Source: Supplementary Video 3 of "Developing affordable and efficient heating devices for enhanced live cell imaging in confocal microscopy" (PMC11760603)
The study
The authors build two low-cost heaters for a confocal microscope stage, an aluminum heat plate and a wireless induction mini-heater, and test whether they allow plant cells to be imaged live during heat treatment.

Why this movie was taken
It tests the wireless mini-heater on whole living seedlings. The field shows hypocotyl cells of an Arabidopsis seedling (six days old in the matching figure) carrying 35Spro::YFP-eEF1Bβ1. Green is YFP fused to eEF1Bβ1, a translation factor, and reports where that protein is. The seedling is mounted in water in a sealed adhesive chamber. The heater is set to 42°C; in the matching experiment it was on for 30 min and then switched off, and the sample fell to 30°C within 10 min and stayed below that. That this schedule applies to the movie is inferred from the text. Single panel, confocal, 40× immersion objective; the printed clock runs from 0 to 110 min over 23 frames (about 5 min apart). No scale bar is visible in the frames supplied.

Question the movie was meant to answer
Does the distribution of YFP-eEF1Bβ1 within hypocotyl cells change during heating and after the heater is switched off, and if so, when and how?

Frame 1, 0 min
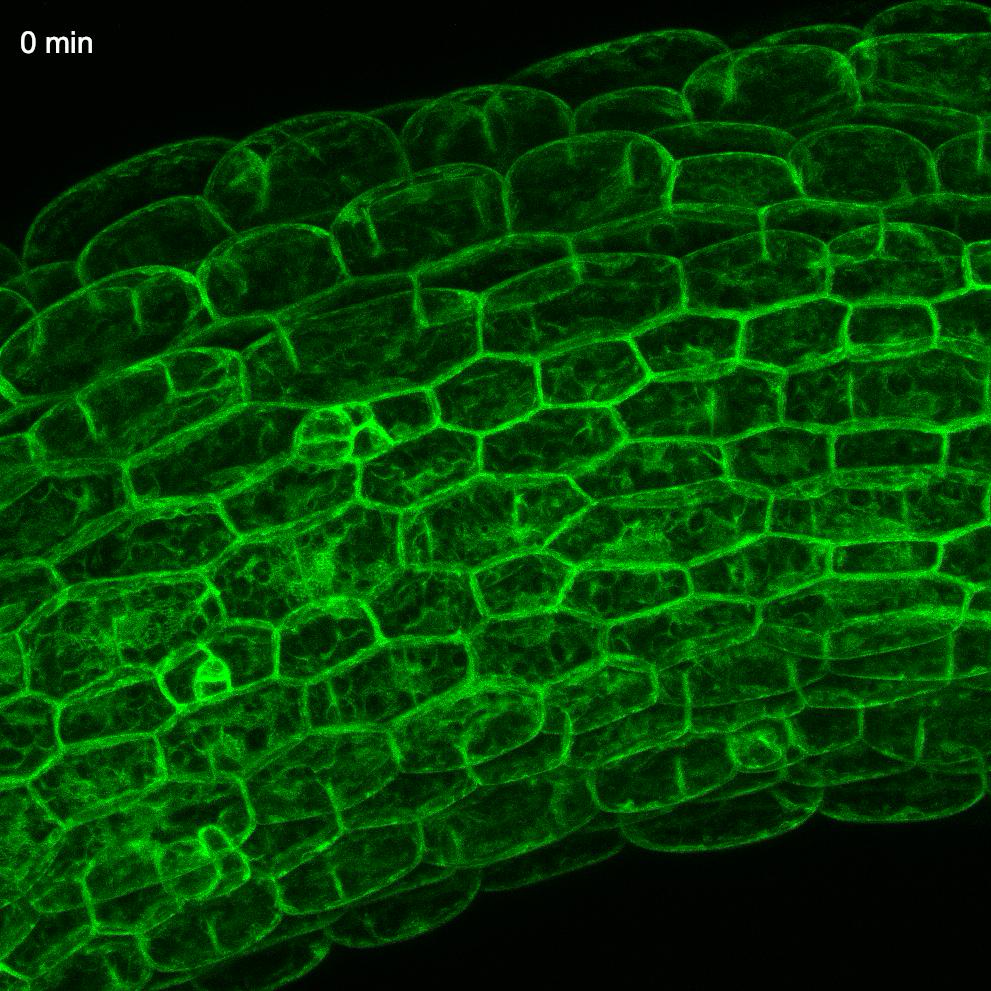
The seedling's hypocotyl is at its starting state, with YFP-eEF1Bβ1 spread through the cytoplasm and no obvious population of bright granules. Each large epidermal cell holds a central vacuole that squeezes the cytoplasm into a thin layer under the wall, with strands crossing or skirting the vacuole. The fusion protein follows this layout, strongest along cell borders, where the cytoplasm of two neighbours lies back to back, and net-like over the cell faces. Part of the border signal may be plasma membrane, since in other work a 35S-driven fusion of this protein marked both plasma membrane and cytosol in root cells (PMC3260303). Small round gaps in the network are probably plastids or other organelles that exclude the protein. A few clusters of small, cytoplasm-rich cells look like stomatal-lineage cells.

From other work, eEF1Bβ belongs to the exchange complex that reloads eEF1A with GTP, so that eEF1A can keep delivering aminoacyl-tRNAs to ribosomes. Severe heat represses translation initiation; ribosomes run off mRNAs, and the released mRNAs and associated proteins can condense into stress granules, which usually dissolve during recovery.

The experiment asks whether heating toward 42°C drives this factor from the diffuse pool into foci, and whether cooling reverses that. The continuous strands and intact cell outlines suggest living, unstressed cells, though one frame cannot show streaming.

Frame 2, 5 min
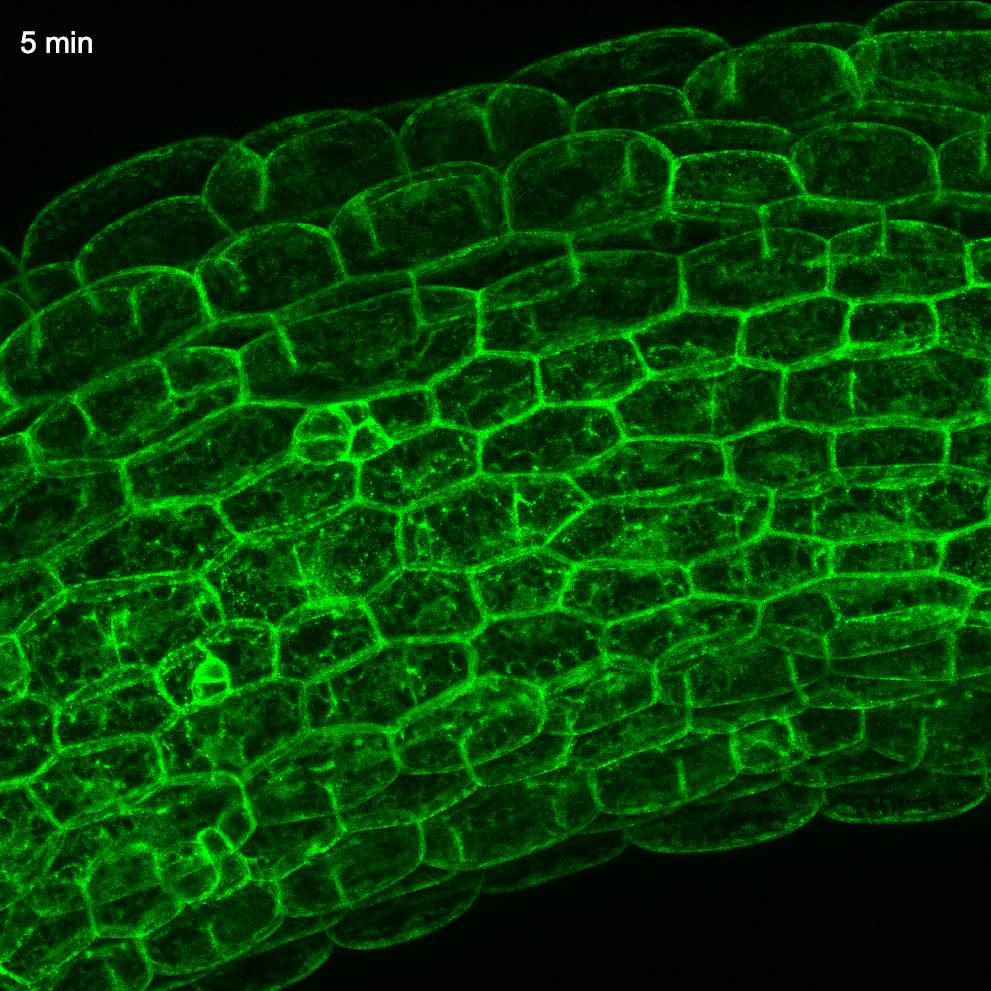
The hypocotyl cells have begun moving YFP-eEF1Bβ1 out of its even cytoplasmic pool and into foci. Within about 5 min, many epidermal cells carry small bright dots over their faces, and the fine cytoplasmic network has broken into short, thick pieces. This is too fast for new synthesis to be the likely source, so existing protein is probably being redistributed. Much remains diffuse, since the cell borders stay strong and nearly continuous.

The dots fit early stress granules, probably assembling as heat slows initiation and ribosomes run off their mRNAs. With no RNA or granule marker, heat-aggregated protein is also possible, and some of the larger pieces may be cytoplasm gathered as strands retract. Dots are clearest in the cells facing the objective and sparser on the curved flanks, perhaps because of focus. The small stomatal-lineage cells still look smooth. Cell outlines are intact, so this looks like a response inside living cells rather than lysis.

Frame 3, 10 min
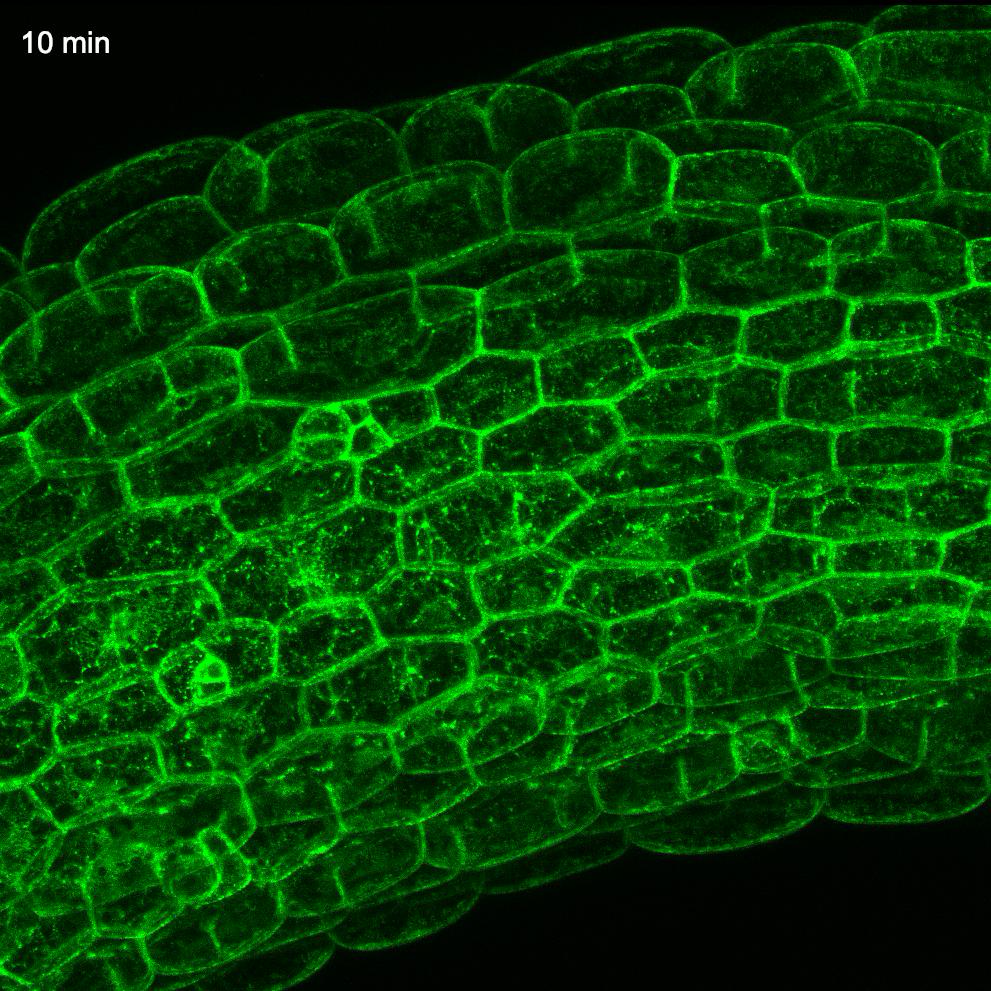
The epidermal cells keep condensing YFP-eEF1Bβ1, now into more numerous, more discrete granules. The clearest gain is in the large cells around the bright stomatal-lineage pair. Patches of cytoplasm that were mostly hazy at 5 min, perhaps thicker cytoplasm around a nucleus, are now crowded with small dots, and the cytoplasm along some borders looks beaded too. Because granules appear where the diffuse protein already lay, local condensation now explains them better than strand retraction alone, though some short, thick pieces remain.

Continued growth in granule number fits a heat stress that is still building or being held, with more mRNPs probably released from translation and nucleating many small foci rather than a few large ones. Granules could also have drifted into these patches by streaming, which 5-min sampling cannot follow. The borders remain strong, so much of the factor is still outside resolvable granules. The stomatal-lineage pair still shows no clear foci, perhaps because its dense cytoplasm masks them.

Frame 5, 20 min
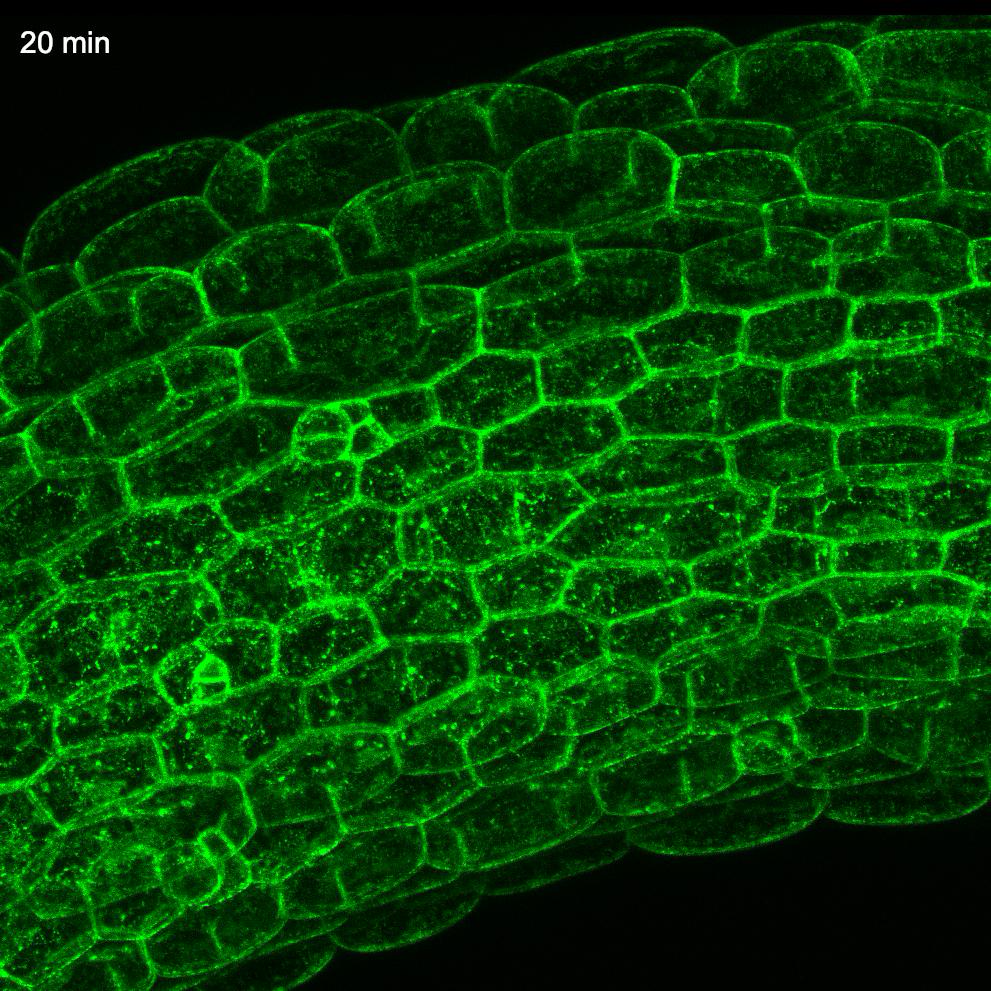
The epidermal cells keep condensing YFP-eEF1Bβ1, but more slowly: foci become rounder and brighter and their number rises by roughly a quarter, with most of that rise complete by 15 min and little added by 20. Foci have also become distinct in cells farther along the hypocotyl that were mostly hazy before, so slower cells seem to be catching up.

Granules probably grow by recruiting more diffuse protein and by fusing when they meet; fusion has been filmed for heat shock granules in Arabidopsis roots (PMC7396158), but 5-min sampling cannot show it here. Total signal stays level, so the brighter foci reflect redistribution, not new protein. Continued gain suggests the heat stress persists and translation is still repressed, though heat-aggregated protein remains possible.

Most foci present at 10 min are still at the same sites at 20 min, far more than chance overlap would give, which suggests that they are anchored or that streaming is weak. That makes delivery by streaming a less likely source of the new foci. Cell borders remain strong and cells intact, so a large pool, perhaps partly membrane-bound, is still uncondensed; the bright stomatal-lineage pair still shows no clear foci.

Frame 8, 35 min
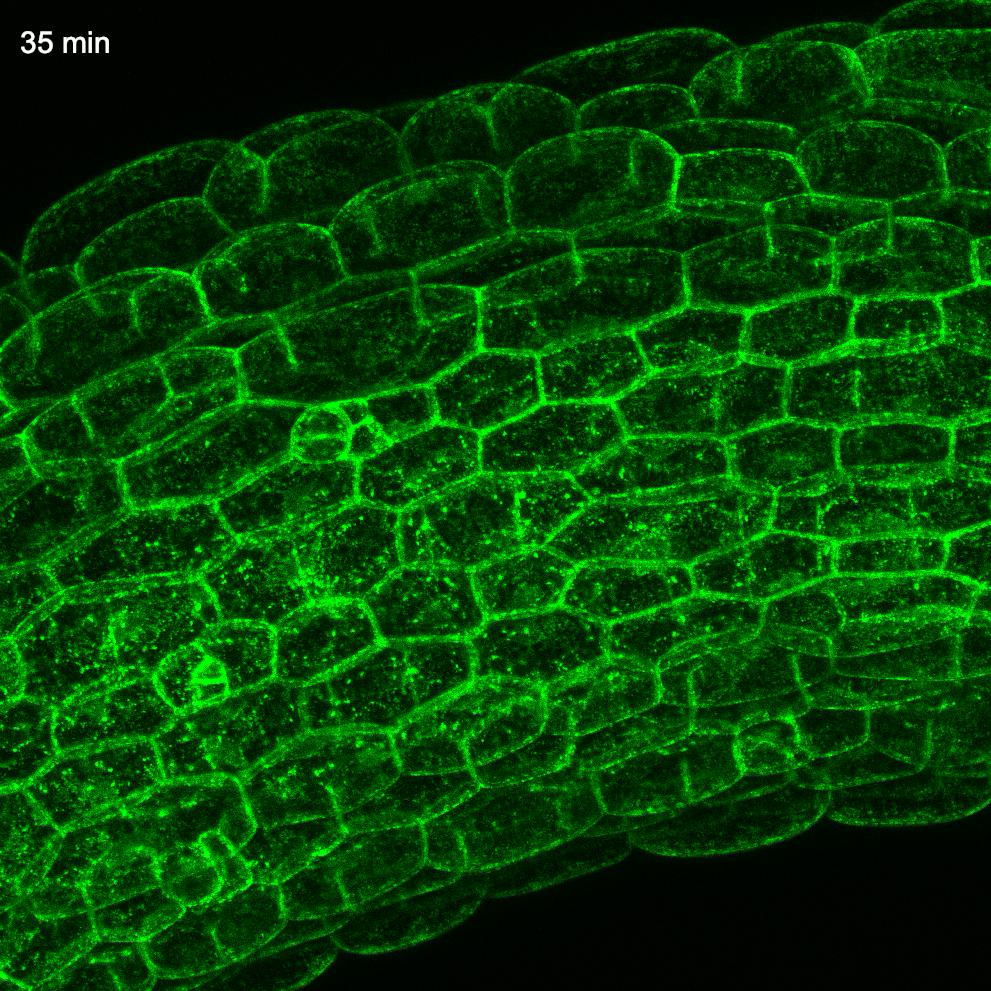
The epidermal cells reach a plateau in this interval: YFP-eEF1Bβ1 foci gain once more in number and brightness from 20 to 25 min, then level off through 35 min. If the heater stayed on until 30 min, as inferred, assembly stopped before heating did. The cells may have used up the protein or mRNPs able to condense, or condensation and release may have come into balance. About three quarters of the 20-min foci are still at the same sites at 35 min, so most granules persist.

Between 30 and 35 min, many cells across the tissue change slightly in which dots are sharp, some hazy patches looking more dotted and others less. A small focus step would explain this mixed pattern better than further condensation. The stomatal-lineage pair still shows no lasting foci; its dense cytoplasm could be masking them.

On the inferred schedule, 35 min catches early cooling, and no clear dissolution has begun. Such a lag would be expected if the tissue is still warm, or if disassembly needs chaperones such as HSP101, which resolves heat-induced aggregates in plants (PMC10299786), and HSP70, which helps clear stress granules in yeast (PMC4536325). Persistence this early cannot separate stress granules from heat aggregates. Continuous borders and intact outlines still argue against lysis.

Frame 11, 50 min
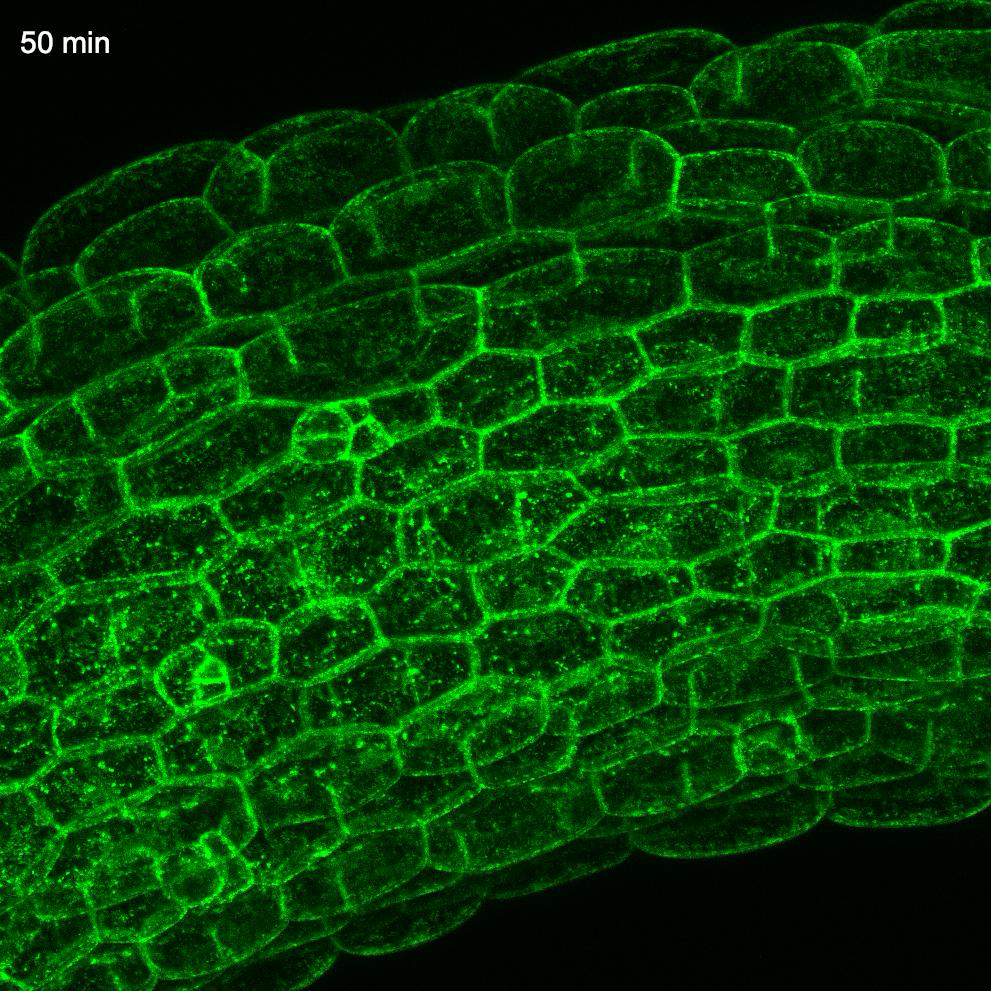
The epidermal cells hold their YFP-eEF1Bβ1 granules through this interval, with no clear net assembly or dissolution. Nearly all the foci seen at 35 min (about 96%) are at the same sites at 50 min, and the diffuse signal does not visibly recover between them. Small differences in individual dots are no larger than the variation between neighbouring time points.

If the heater went off at 30 min, the tissue has probably been below 30°C for about 10 min, so cooling alone has not promptly reversed condensation. Disassembly probably waits on chaperone activity and resumed translation. Slow-clearing stress granules and heat aggregates both still fit. The fixed positions suggest anchoring or little streaming, while the intact cell borders still argue against lysis.

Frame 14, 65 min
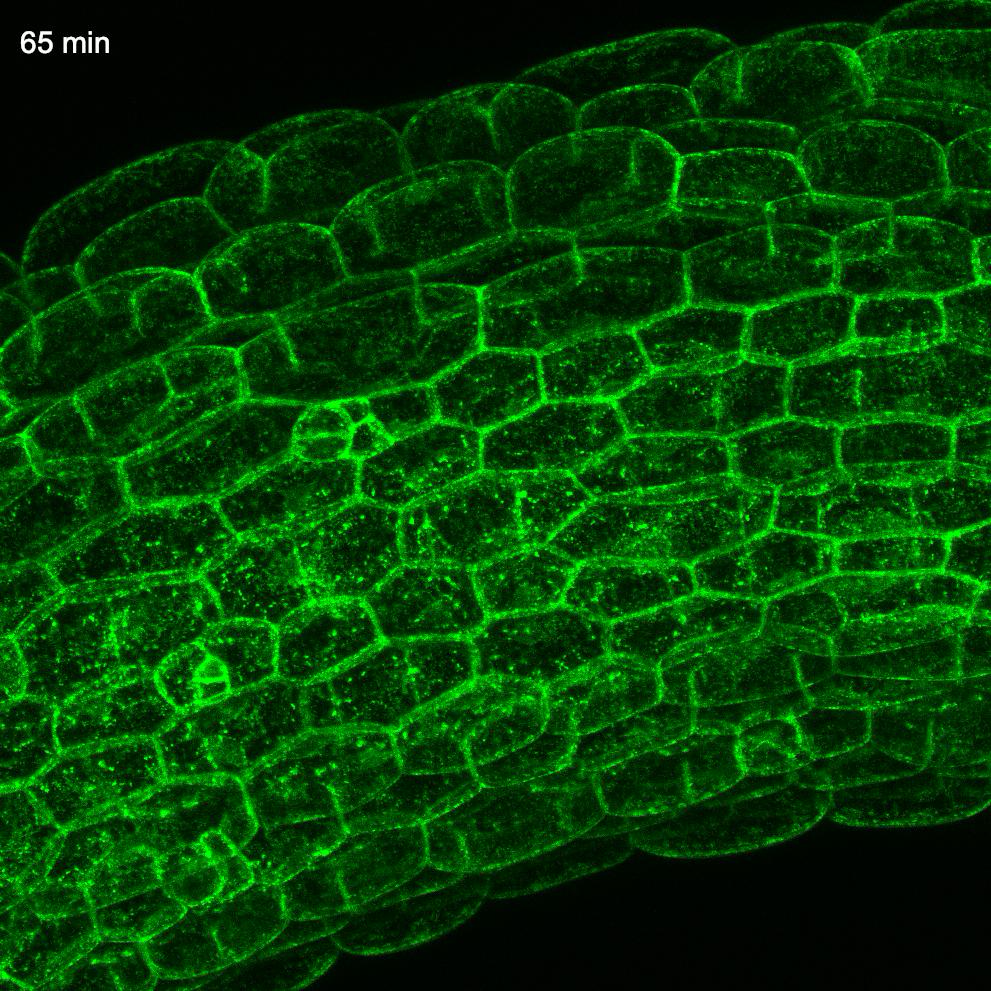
The epidermal cells still hold YFP-eEF1Bβ1 in granules, with no clear net loss or growth between 50 and 65 min. Nearly all the foci persist in place, and the cytoplasm between them does not regain its smooth signal.

If the heater went off at 30 min, the tissue has now been below 30°C for about 25 min, so the lag can no longer be put down to residual warmth alone. Recovery times differ widely in other work: yeast foci of the elongation factor eEF3 dissolve within 20 min (PMC3581570), whereas UBP1b stress granules in Arabidopsis are only weaker after 3 h at 22°C and take 6 to 12 h to disappear (PMC4911357). Slow disassembly is therefore well within the range for plants, and stable heat aggregates also fit. Continuing stress from the sealed chamber or repeated imaging could also hold translation down.

The fixed foci raise another possibility: both chaperone-driven disassembly and actomyosin streaming use ATP, so a low energy supply could explain the persistence and the stillness together. That is a guess; intact outlines argue against lysis but do not show that the cells have recovered.

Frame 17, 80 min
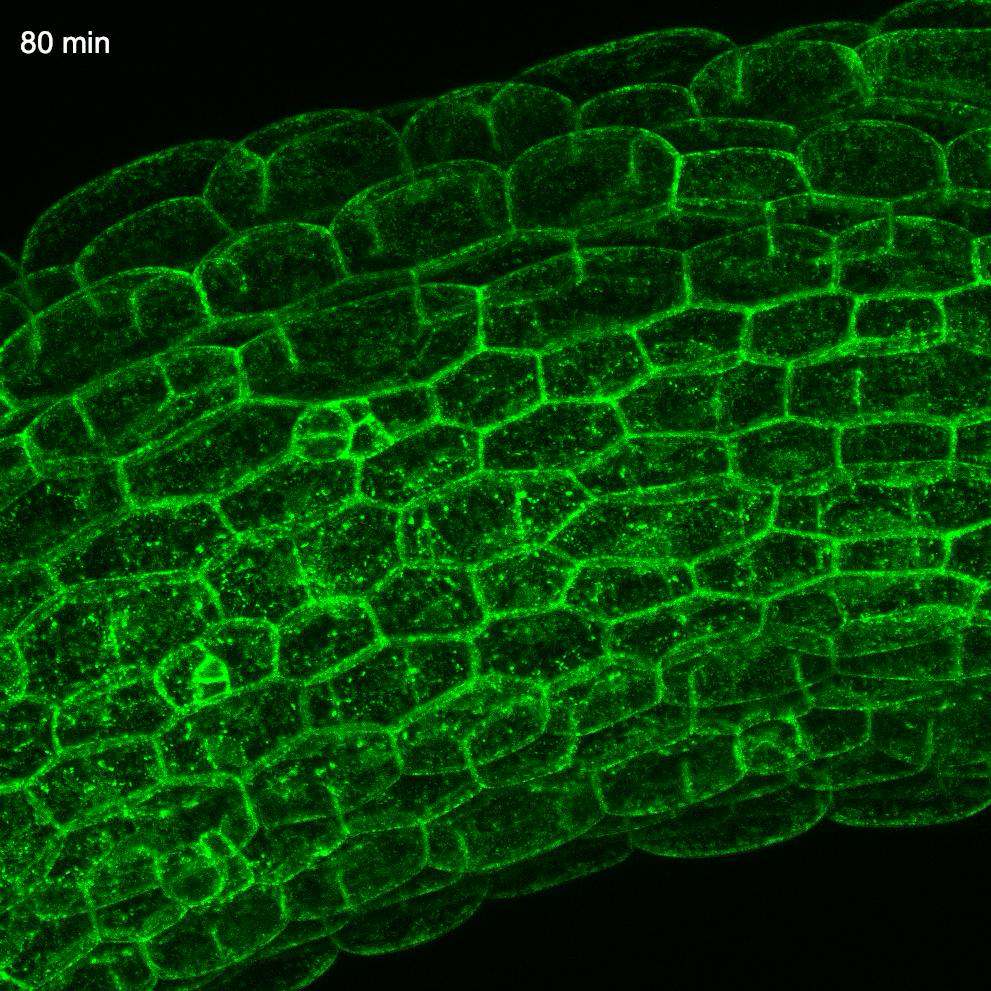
The epidermal cells still keep their YFP-eEF1Bβ1 in granules, with no clear net dissolution between 65 and 80 min. Nearly all the foci seen at 65 min (about 98%) are at the same sites at 80 min, and the diffuse signal between them does not visibly refill. The large cells on the upper flank, where granules were always sparse, also look unchanged: they do not rebuild visible cytoplasmic strands. The whole tissue is almost static, and the very slight loss of total signal is probably bleaching.

On the inferred schedule, the tissue has been below 30°C for about 40 min. That argues against condensates that reverse as soon as the temperature falls. It does not yet single out stable aggregates, because plant stress granules can take hours to clear. The stillness keeps my low-energy guess open, since streaming and strand rebuilding both need active actomyosin, but anchored foci would look the same at 5-min sampling.

